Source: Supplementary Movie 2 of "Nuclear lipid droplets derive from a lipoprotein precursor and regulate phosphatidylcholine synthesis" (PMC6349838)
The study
The authors use Huh7 human hepatocarcinoma cells to ask where lipid droplets (LDs) in the nucleus come from and what they do. Some nuclear LDs lie in the lumen of the type I nucleoplasmic reticulum (NR), an intranuclear extension of the inner nuclear membrane; others lie in the nucleoplasm.

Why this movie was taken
Huh7 cells were treated with oleic acid and tunicamycin (OA/TM, which loads lipid and causes ER stress), then moved to fresh medium without them and filmed live by confocal microscopy. Green is most likely EGFP-tagged LBR, a protein of the inner nuclear membrane, which marks the nuclear rim and the NR; red is LDs (dye not stated for this movie). An LD within a green ring is read as NR-lumenal, one outside rings as nucleoplasmic. Single panel; a white arrow marks one LD. The printed clock runs from -40 to 40 min over 41 frames, about 2 min apart; what time zero marks is not stated. Scale bar 10 µm.

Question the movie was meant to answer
After OA/TM is removed, what happens over time to LDs in the nucleus and to the LBR signal around them?

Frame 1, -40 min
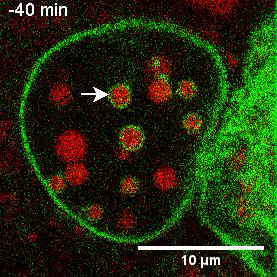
This Huh7 nucleus holds lipid droplets in two compartments at once, as expected soon after oleic acid loading and tunicamycin-induced ER stress. In hepatocytes, neutral lipid is normally delivered into the ER lumen as precursor for very-low-density lipoprotein. The ER lumen is continuous with the space between the nuclear membranes, and so with the type I nucleoplasmic reticulum, where the inner membrane alone folds inward. Work from this study indicates that under ER stress these lumenal droplets accumulate there and can later reach the nucleoplasm, where they can recruit CCTα, an enzyme that promotes phosphatidylcholine synthesis. The washout now asks what becomes of the droplets and the membrane around them.

LBR traces a continuous nuclear rim around roughly a dozen droplets, about 1–2.5 µm across. The arrowed droplet and the one just below it each have a nearly complete LBR ring, so they probably lie inside the reticulum lumen, and several smaller droplets carry patchier LBR. Others, including the largest, show no clear ring and read as nucleoplasmic, although a thin or weakly labelled membrane could be missed in a noisy single plane. The neighbouring cell has far more LBR signal, probably from higher expression, so it is a poor guide to rings.

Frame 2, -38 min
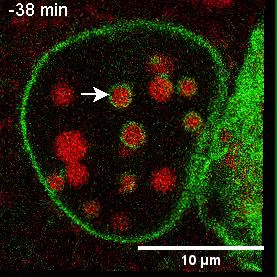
The nucleus keeps both droplet populations essentially unchanged over these two minutes, with no sign of a droplet leaving its membrane or being consumed. LBR still encircles the arrowed droplet and the one below it, while the largest droplet and its neighbour remain without a clear ring. Two smaller droplets on the side facing the adjacent cell now show more complete LBR outlines than the patchy signal noted before. They are therefore better candidates for the reticulum lumen, and the difference more likely reflects focus and noise than new membrane wrapping.

Droplets in the lower nucleus shift by up to about half a micrometre, and the nearby rim shifts slightly too, so slight nuclear deformation or rotation probably carries them, rather than directed transport. The dimming of a small droplet near the lower rim could simply be movement out of the focal plane. The persistent rings suggest that the lumenal compartment is stable on this timescale, so any release must come later or be rare.

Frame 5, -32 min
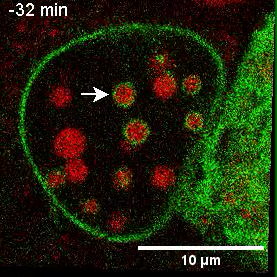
The nucleus is still holding its lumenal droplets in place: over six more minutes no LBR ring clearly opens, and no droplet visibly leaves, fuses or shrinks. LBR continues to outline the arrowed droplet, the one below it and the two small droplets facing the adjacent cell, which strengthens the case that those two are also in the reticulum lumen. The largest droplet stays pressed against its unringed neighbour without merging, so their surfaces are probably well covered by phospholipid and protein. A patch of LBR persists on the uppermost droplet of the cluster, perhaps a piece of reticulum cut obliquely.

Droplets shift by only about 0.3–0.5 µm and not all in the same direction, so slight nuclear deformation combined with confined local motion fits better than simple rotation. The nuclear rim blurs where it meets the LBR-rich neighbour, probably because that cell overlaps it or the envelope tilts through the focal plane; envelope breakdown is not indicated.

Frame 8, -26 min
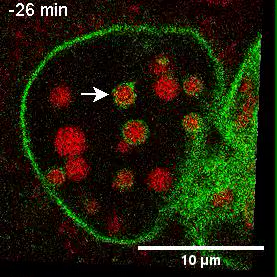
The reticulum sheath around the arrowed droplet stays closed but is uneven, carrying more LBR on the side facing the droplet cluster, where it now forms a small spur. The spur is clearest over the last two minutes or so, yet that side already held more LBR than the rest of the ring in most earlier frames. It is therefore probably a lasting fold, or the base of a reticulum tubule continuing from the sheath, rather than membrane newly gathering before an opening. The rest of the ring persists and the droplet keeps its diameter of about 1.6 µm.

The droplet below keeps its ring, and the largest droplet and its neighbour remain unringed and unfused. LBR around the two small droplets facing the adjacent cell looks patchier, though noise and that cell's signal make loss uncertain.

The adjacent cell's LBR-rich ER shifts within minutes, drawing back beside the upper nucleus and spreading toward its lower flank, while the nuclear outline itself barely changes.

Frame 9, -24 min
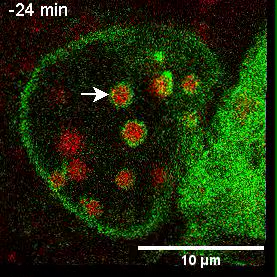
The nucleus is now being sampled at a different height, so most of this abrupt change is geometry rather than droplet turnover. The LBR rim becomes broad and faint around the whole nucleus, as expected where the envelope curves over, and several unringed droplets dim or look smaller together, while the droplet near the lower rim brightens. That return supports the earlier view that it had only left the plane.

Sheaths around the arrowed droplet and the one below it persist at this level, which fits membrane enclosing them in depth. The arrowed droplet's spur no longer stands out, although that side of the ring stays slightly richer in LBR, as expected of a fold cut at another height.

In the upper cluster, a dense LBR cap now lies against a droplet that looked bare at -26 min, with a separate LBR spot above it. A weaker LBR patch lay beside the same droplet at -40 to -36 min, so these are probably standing reticulum folds outside the previous plane, although rapid membrane gathering cannot be excluded. Some droplets read as nucleoplasmic may therefore touch reticulum above or below.

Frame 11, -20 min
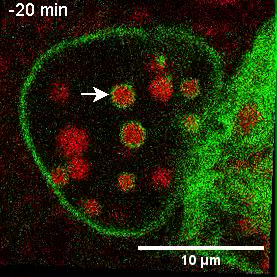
The nucleus has consumed none of its large droplets: as the optical section returns toward mid-nucleus and the LBR rim sharpens, the largest droplet, its partner and the droplet near the left rim regain brightness and apparent size together. Such joint recovery within four minutes fits refocusing far better than lipid resynthesis.

The dense LBR cap in the upper cluster shrinks by -22 min and is nearly gone now, while the separate spot dims beside a small reappearing droplet. This favours reticulum lying above or below the droplet over rapid membrane gathering, though true membrane loss cannot be excluded. An apparently bare droplet may thus still touch reticulum in depth.

LBR sheaths persist around the arrowed droplet and the one below it, so there is still no visible release. The adjacent cell now shows a clearer droplet and patchier LBR away from the cell boundary, probably combining the focus change with ER rearrangement.

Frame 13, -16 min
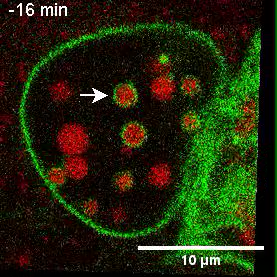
The nucleus still shows no release from the reticulum and no droplet loss four minutes on. LBR sheaths around the arrowed droplet and the one below it stay nearly complete, and the LBR outline of the small droplet facing the adjacent cell persists. The nuclear rim sharpens along its upper shoulder while the largest droplet, its partner and the unringed droplet on the lower side facing the adjacent cell become crisper. That shared change means the section has settled nearer mid-nucleus, not that droplets are growing. The largest pair still touches without fusing.

In the upper cluster, the LBR spot nearly vanishes at -18 min and returns as a compact point by -16 min. It is probably a small reticulum fold or tip bobbing through the plane; membrane made and lost this fast is less likely.

The droplet at the lower-left rim carries LBR where it touches the envelope, so it may sit near a base of the reticulum, where inner membrane folds inward. The adjacent cell's ER and droplets keep rearranging.

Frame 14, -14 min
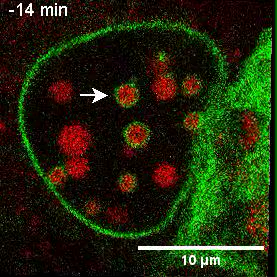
The nucleus still keeps its lumenal droplets enclosed, while its flank toward the adjacent cell relaxes outward slightly. Droplets on that lower side move about 0.3–0.5 µm toward the neighbour, whereas the arrowed droplet and largest droplet barely move. This graded shift fits local nuclear deformation better than whole-nucleus drift or directed droplet transport.

Below, a dark gap now separates the nuclear rim from the neighbour's LBR-rich ER, so the envelope appears as a distinct line where it was blurred. That supports the earlier reading of overlap or tilt there, not envelope breakdown. The neighbour's ER has probably drawn back, although a small focus change could also contribute.

LBR completely outlines the droplet below the arrowed one. The arrowed droplet retains its sheath, with a faint LBR tuft toward the upper cluster, on the side that has carried extra LBR through most frames so far. That constancy fits a fold or tubule base attached to the sheath, not an opening. The largest pair remains unfused.

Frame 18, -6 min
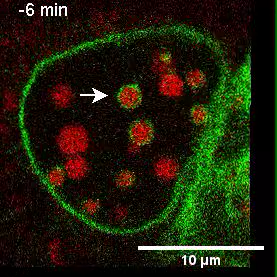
The nucleus is changing shape around an intact set of lumenal droplets. Its upper-left envelope flattens into a blunter corner and its lower edge rises slightly. Droplets toward the neighbour move upward by about 0.5 µm, while the upper-left droplet sinks and the largest barely moves. This uneven pattern is neither whole-nucleus drift nor simple rotation, so the nucleoplasm is probably being sheared, perhaps by cytoskeletal tension or contact with the neighbour. The blurred upper-right rim suggests the envelope also tilts there.

The arrowed droplet keeps its LBR sheath, now stronger along its upper edge, with no opening. The droplet below has a patchier sheath, especially where a small, dim droplet beside it has become clearer. Focus or noise could explain this, so it is only a possible early thinning, not a release. LBR still outlines the upper small droplet facing the neighbour and the one below it, which now stands clearer of the neighbour's ER, supporting a sheath of its own. The largest pair still touches without fusing.

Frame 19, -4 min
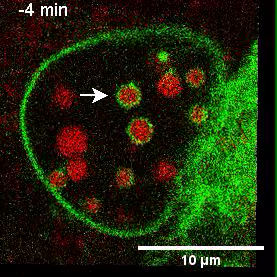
The nucleus still encloses its lumenal droplets, and the possible thinning I raised at -6 min is not borne out: LBR again forms a nearly complete sheath around the droplet below the arrowed one, while the dim droplet beside it fades. The arrowed droplet also keeps its sheath, with an LBR tuft, again on the side facing the cluster, that is probably a fold of reticulum rather than an opening.

The blunt upper-left corner softens, but the nucleus is still about 0.7 µm shorter from its upper to its lower edge than at -14 min, so most of the deformation persists.

The envelope broadens along the top and toward the neighbour, the droplet on that lower flank dims, and the neighbour's LBR fills in. Together these suggest a tilted or slightly different section, though ER movement may contribute. The compact LBR spot in the upper cluster brightens again, consistent with a reticulum tip re-entering the plane. The largest pair remains unfused.

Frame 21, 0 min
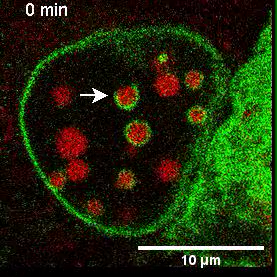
The reticulum sheath around the arrowed droplet has opened. LBR falls to near background over about a quarter of the circumference, on the side facing the upper envelope, and forms a strong crescent along the opposite, lower side with a patch toward the cluster. The ring was still closed at -2 min and no earlier frame shows such a gap, while the droplet below keeps a nearly complete sheath now, so noise or a general focus change is unlikely. The gap lies beside the LBR tuft, which was at its brightest at -2 min, so the membrane probably tore next to that fold and began to recoil. The droplet has neither shrunk nor moved away from its remaining LBR, so it is exposed rather than displaced.

The lower small droplet facing the neighbour has a clear, closed sheath. The neighbour's LBR-rich ER draws back from the nuclear flank by -2 min, and the gap between the cells persists at 0, so part of the earlier filling-in was reversible overlap. LBR spreads inward beneath the top edge of the nucleus, probably because the envelope slopes there. The largest pair remains unfused.

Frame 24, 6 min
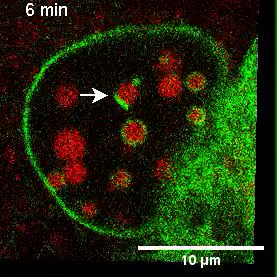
The reticulum sheath that broke at 0 min now peels off most of the arrowed droplet, so this droplet is probably passing from the lumen into the nucleoplasm. By 2 min LBR has gone from most of its circumference, gathering into a thick patch on the lower-left side and a small knob at the upper right. By 4–6 min the patch is a compact, nearly straight bar about 1.7 µm long, while the droplet keeps its size and position.

Most of the LBR is gathered rather than lost: measured against the intact sheath below, bar and knob together hold roughly 80–95% of what the ring held. Membrane probably recoiled into folded remnants, although LBR clustering within intact membrane cannot be excluded. Focus or bleaching is unlikely, because the droplet below keeps its ring throughout. This fits inner-membrane disruption known from Huh7 cells [PMC8846306]. In another movie of this study, perilipin-EGFP coats a droplet at about the moment its LBR ring is lost, so the bare surface here could likewise meet nucleoplasmic proteins such as CCTα, which is not imaged.

The neighbour's ER spreads over the lower flank, where a droplet dims, probably a focus or overlap effect.

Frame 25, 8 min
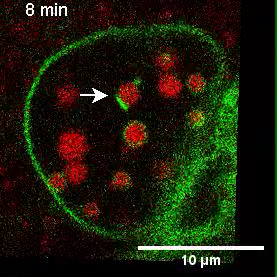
The opened reticulum around the arrowed droplet stays open, with no sign of the sheath resealing. LBR remains a compact bar along the droplet's lower-left side plus a fainter knob at the upper right, and most of the surface between them is bare. After the fast retraction between 0 and 4–6 min, the membrane seems to have settled. The droplet keeps its size and stays against the bar, so losing its sheath has not sent it drifting off; the remnant or the surrounding chromatin probably holds it in place.

The droplet below still has its ring, so the opening remains local. The upper small droplet facing the neighbour has weaker LBR, and the lower one has LBR mainly on the neighbour's side. Both have flickered this way before, so neither counts as opening yet.

The neighbour's LBR-rich ER thins into a band around a darker region, probably through ER movement or a focus change, while the flank droplet stays dim.

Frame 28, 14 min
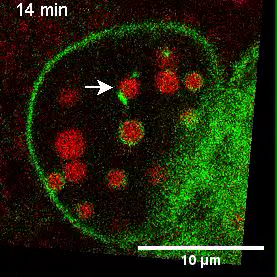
The opened reticulum has not resealed, and its remnants are shrinking while the arrowed droplet stays with them. The LBR bar shortens from about 1.6 to 1.3 µm without becoming thicker, and the knob on the opposite side shrinks to a small point that now sits just off the droplet surface. Folded membrane is probably compacting or beginning to lose LBR, although a change in tilt could also shorten the bar. The droplet keeps its size and moves about 0.3 µm closer to the upper cluster, with the bar largely moving along. That supports attachment to the remnant, or shared confinement by chromatin.

The droplet below still has a nearly complete sheath, so rupture remains a local event. The upper small droplet facing the neighbour regains its LBR outline, so its weakening at 8 min was not an opening; the lower one stays patchy and undecided.

The neighbour's ER refills its darker region by 10 min, and the dim flank droplet becomes clearer again by 14 min, consistent with overlap or focus rather than lipid consumption.

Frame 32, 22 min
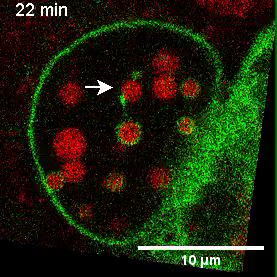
The opened reticulum now shows where its remnant leads. By 16 min a thin LBR strand runs from the compact bar beside the arrowed droplet toward the still-sheathed droplet below; it reaches that sheath at 18–20 min and is still present at 22 min. The two droplets were therefore probably held in connected parts of one reticulum, with the sheath failing around only one. A separate strand lying between them cannot be excluded.

The remnant is losing LBR: the bar shortens to about 1 µm, and bar and knob together hold roughly half of what they held just after opening. The sheath below keeps its LBR in the same frames, so bleaching does not explain this; LBR probably disperses along the strand, although membrane leaving the plane could contribute. The knob remains just off the droplet. The droplet itself stays bare and unshrunken and moves about 0.4 µm closer to the upper cluster, so it has probably loosened slightly, but release has not led to its consumption.

The lower small droplet facing the neighbour, undecided at 14 min, again shows an LBR outline, so it has not opened. The sharper rim, brighter flank and upper-cluster droplets, and lost LBR spot there together suggest a section nearer mid-nucleus, while the neighbour's ER gathers into a band along the flank.

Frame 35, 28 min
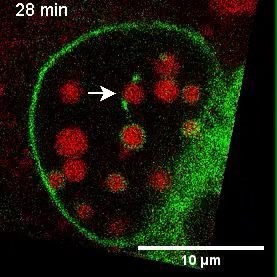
The opened reticulum stays tethered to its intact neighbour. The LBR strand runs from the bar almost to the still-sheathed droplet below at 24–26 min, then looks fainter close to that sheath at 28 min, while the bar itself does not lengthen and measures about 0.8–1.1 µm. This strengthens the reading of one connected reticulum with a local rupture. The strand's changing reach probably reflects a thin tubule flexing or tilting through the plane, rather than the remnant being drawn out along it.

The arrowed droplet remains bare and unshrunken about 28 minutes after its sheath opened. It and the droplet below shift by about 0.3–0.5 µm, keeping a spacing near 3.4 µm, but several other nuclear droplets shift similarly, so this is mostly common nuclear motion and not evidence of a special link.

The upper small droplet facing the neighbour now looks almost bare, but it has no condensed remnant and has regained LBR before, so opening is unproven. The nearby rim blurs as the neighbour's LBR fills the gap, and an LBR spot returns on the uppermost droplet, suggesting tilt or refocusing.

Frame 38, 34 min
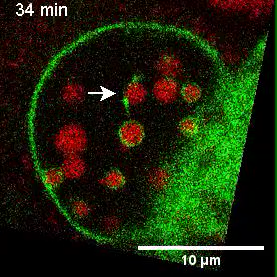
The opened reticulum remains open and linked toward its intact neighbour, 34 minutes after the sheath first gaped. At 30 min the LBR strand again reaches the still-sheathed droplet below, then shortens to a bar with a tapering tail by 34 min. As this reach has come and gone before, it probably reflects a flexing or tilting tubule rather than steady flow of remnant membrane into it. The arrowed droplet stays bare and unshrunken, and the knob opposite becomes fainter and more diffuse.

The upper small droplet facing the neighbour, almost bare at 28 min, regains a clear LBR outline, so it had not opened. The lower-centre droplet keeps a partial LBR edge, suggesting reticulum contact there too.

The lower envelope rises by about half a micrometre, while the upper rim broadens and several droplets dim, which fits renewed deformation with a focus change. The neighbour's LBR spreads over the lower flank, though a shifted field also exposes more of that cell.

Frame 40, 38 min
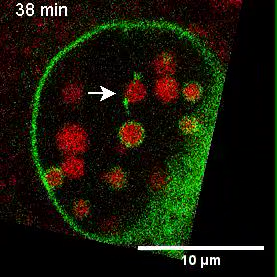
The opened reticulum ends nearly as it was at 34 min: the arrowed droplet is still bare, unshrunken and beside its remnant more than half an hour after its sheath failed. LBR still forms a bar with a tail pointing toward the sheathed droplet below. The opposite knob, diffuse at 34 min, becomes distinct again, so its fading was probably focus or tilt rather than membrane loss.

The droplet below and the two small ones facing the neighbour keep LBR outlines, so only one sheath has clearly opened in this plane. The droplet at the left rim stays LBR-rich mainly where it abuts the envelope, which supports contact with the inner membrane there but does not show new wrapping. The largest pair remains unfused.

The upper-left envelope keeps the flattened outline it took on between about 4 and 18 min, so this change of nuclear shape has lasted. The apparent retreat of the neighbour's LBR is mostly a shift of the cropped field, about 2 µm between 36 and 38 min. Because the droplet pattern is preserved, cell or stage movement probably caused it, not nuclear reorganisation.

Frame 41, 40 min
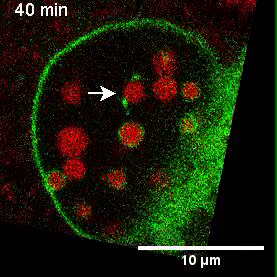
The opened reticulum has not resealed by the end of the movie. The arrowed droplet is still bare, keeps its diameter of about 1.6 µm and sits against the LBR bar, whose short tail still points toward the sheathed droplet below. The opposite knob is fainter again, as it has been before.

The droplet below has a thinner but still traceable LBR sheath, and the two small droplets facing the neighbour keep partial outlines. Over 80 minutes, one sheath therefore clearly failed in this plane, and no large droplet was clearly consumed. In this cell, losing the membrane and losing the lipid are separate steps: the droplet probably became nucleoplasmic, ending about 0.8 µm closer to the upper cluster than when its sheath opened, which is only about half its own diameter.

The nuclear outline changes little in these last two minutes. The neighbour's LBR looks broader along the flank, mainly because the shifted field exposes more of that cell, although overlap or envelope tilt probably adds to the blurred rim.

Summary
Huh7 cells under lipid load and ER stress hold droplets both inside the nucleoplasmic reticulum, within an LBR-labelled inner-membrane sheath, and apparently free in the nucleoplasm. From -40 to -2 min, the sheaths around the arrowed droplet and the one below it stay closed. Most flicker of other droplets and LBR spots fits focus changes, notably at -24 to -20 min, while the nucleus flexes mildly beside its neighbour.

At 0 min the arrowed sheath gapes over about a quarter of its circumference. By 2 min LBR has left most of the droplet's surface, and by 4–6 min it is a compact bar on one side with a small knob opposite, together holding most of the ring's LBR. The membrane probably ruptured and recoiled. Over the next 20 min the remnant loses roughly half its LBR, although the sheath below does not, and from 16 min a thin strand runs from the bar toward that sheath. The exposed droplet shifts gradually by about 0.8 µm toward the upper cluster, mostly between 10 and 22 min. At 40 min it remains bare, about 1.6 µm across as before, and beside the bar, so exposure was fast and local, without evident lipid consumption or long-range movement.

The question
The movie answers partly. It clearly shows one lumenal droplet losing its LBR ring: compare -2 min (ringed), 0 min (gap), 2–6 min (peeling) and 22 and 40 min (bare, with remnant). The printed zero falls on the first frame with a gap. The droplet below keeps its ring, which argues against bleaching or a general focus loss. This supports conversion of a lumenal droplet to a nucleoplasmic one by local sheath breakdown. Rupture itself is inferred, because LBR could cluster within intact membrane, but other movies of the study point the same way: in one, a sheath opens on one side and its remnant withdraws; in another, perilipin-EGFP reaches a droplet at about the moment its LBR ring is lost. One event in one plane cannot give a frequency or show that washout caused it. No large droplet clearly disappears, though the flank droplet, dim at 40 min, is obscured. Longer-term fate remains unknown.

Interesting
First, the LBR strand may be a reticulum tubule linking two droplets, which would mean a sheath can fail without its connected neighbour failing. Confidence is moderate, because an independent strand could lie there. Fast three-dimensional super-resolution imaging or correlative electron tomography, with a lumenal marker, could test continuity and leakage.

Second, the arrowed sheath carries extra LBR on the side facing the cluster in most frames before opening, most strongly at -2 min; the gap appears beside that tuft, and a knob remains on a similar side afterward. Membrane may tear next to, and recoil onto, existing reticulum attachments. Confidence is low to moderate, given noise and tilt. Photobleaching the tuft and tracking several openings in volume would help.

Third, the droplet begins its slow shift some 10 min after opening, as its remnant loses LBR, so remnant membrane may hold a freshly exposed droplet in place for a while. Confidence is low: the nucleus also changes shape then, although the shift remains after allowing for movement of the other droplets. Droplet movement shows no peak of nuclear deformation at the opening itself, so strain as a trigger is not supported here. Severing the remnant by laser and tracking the droplet would test tethering.

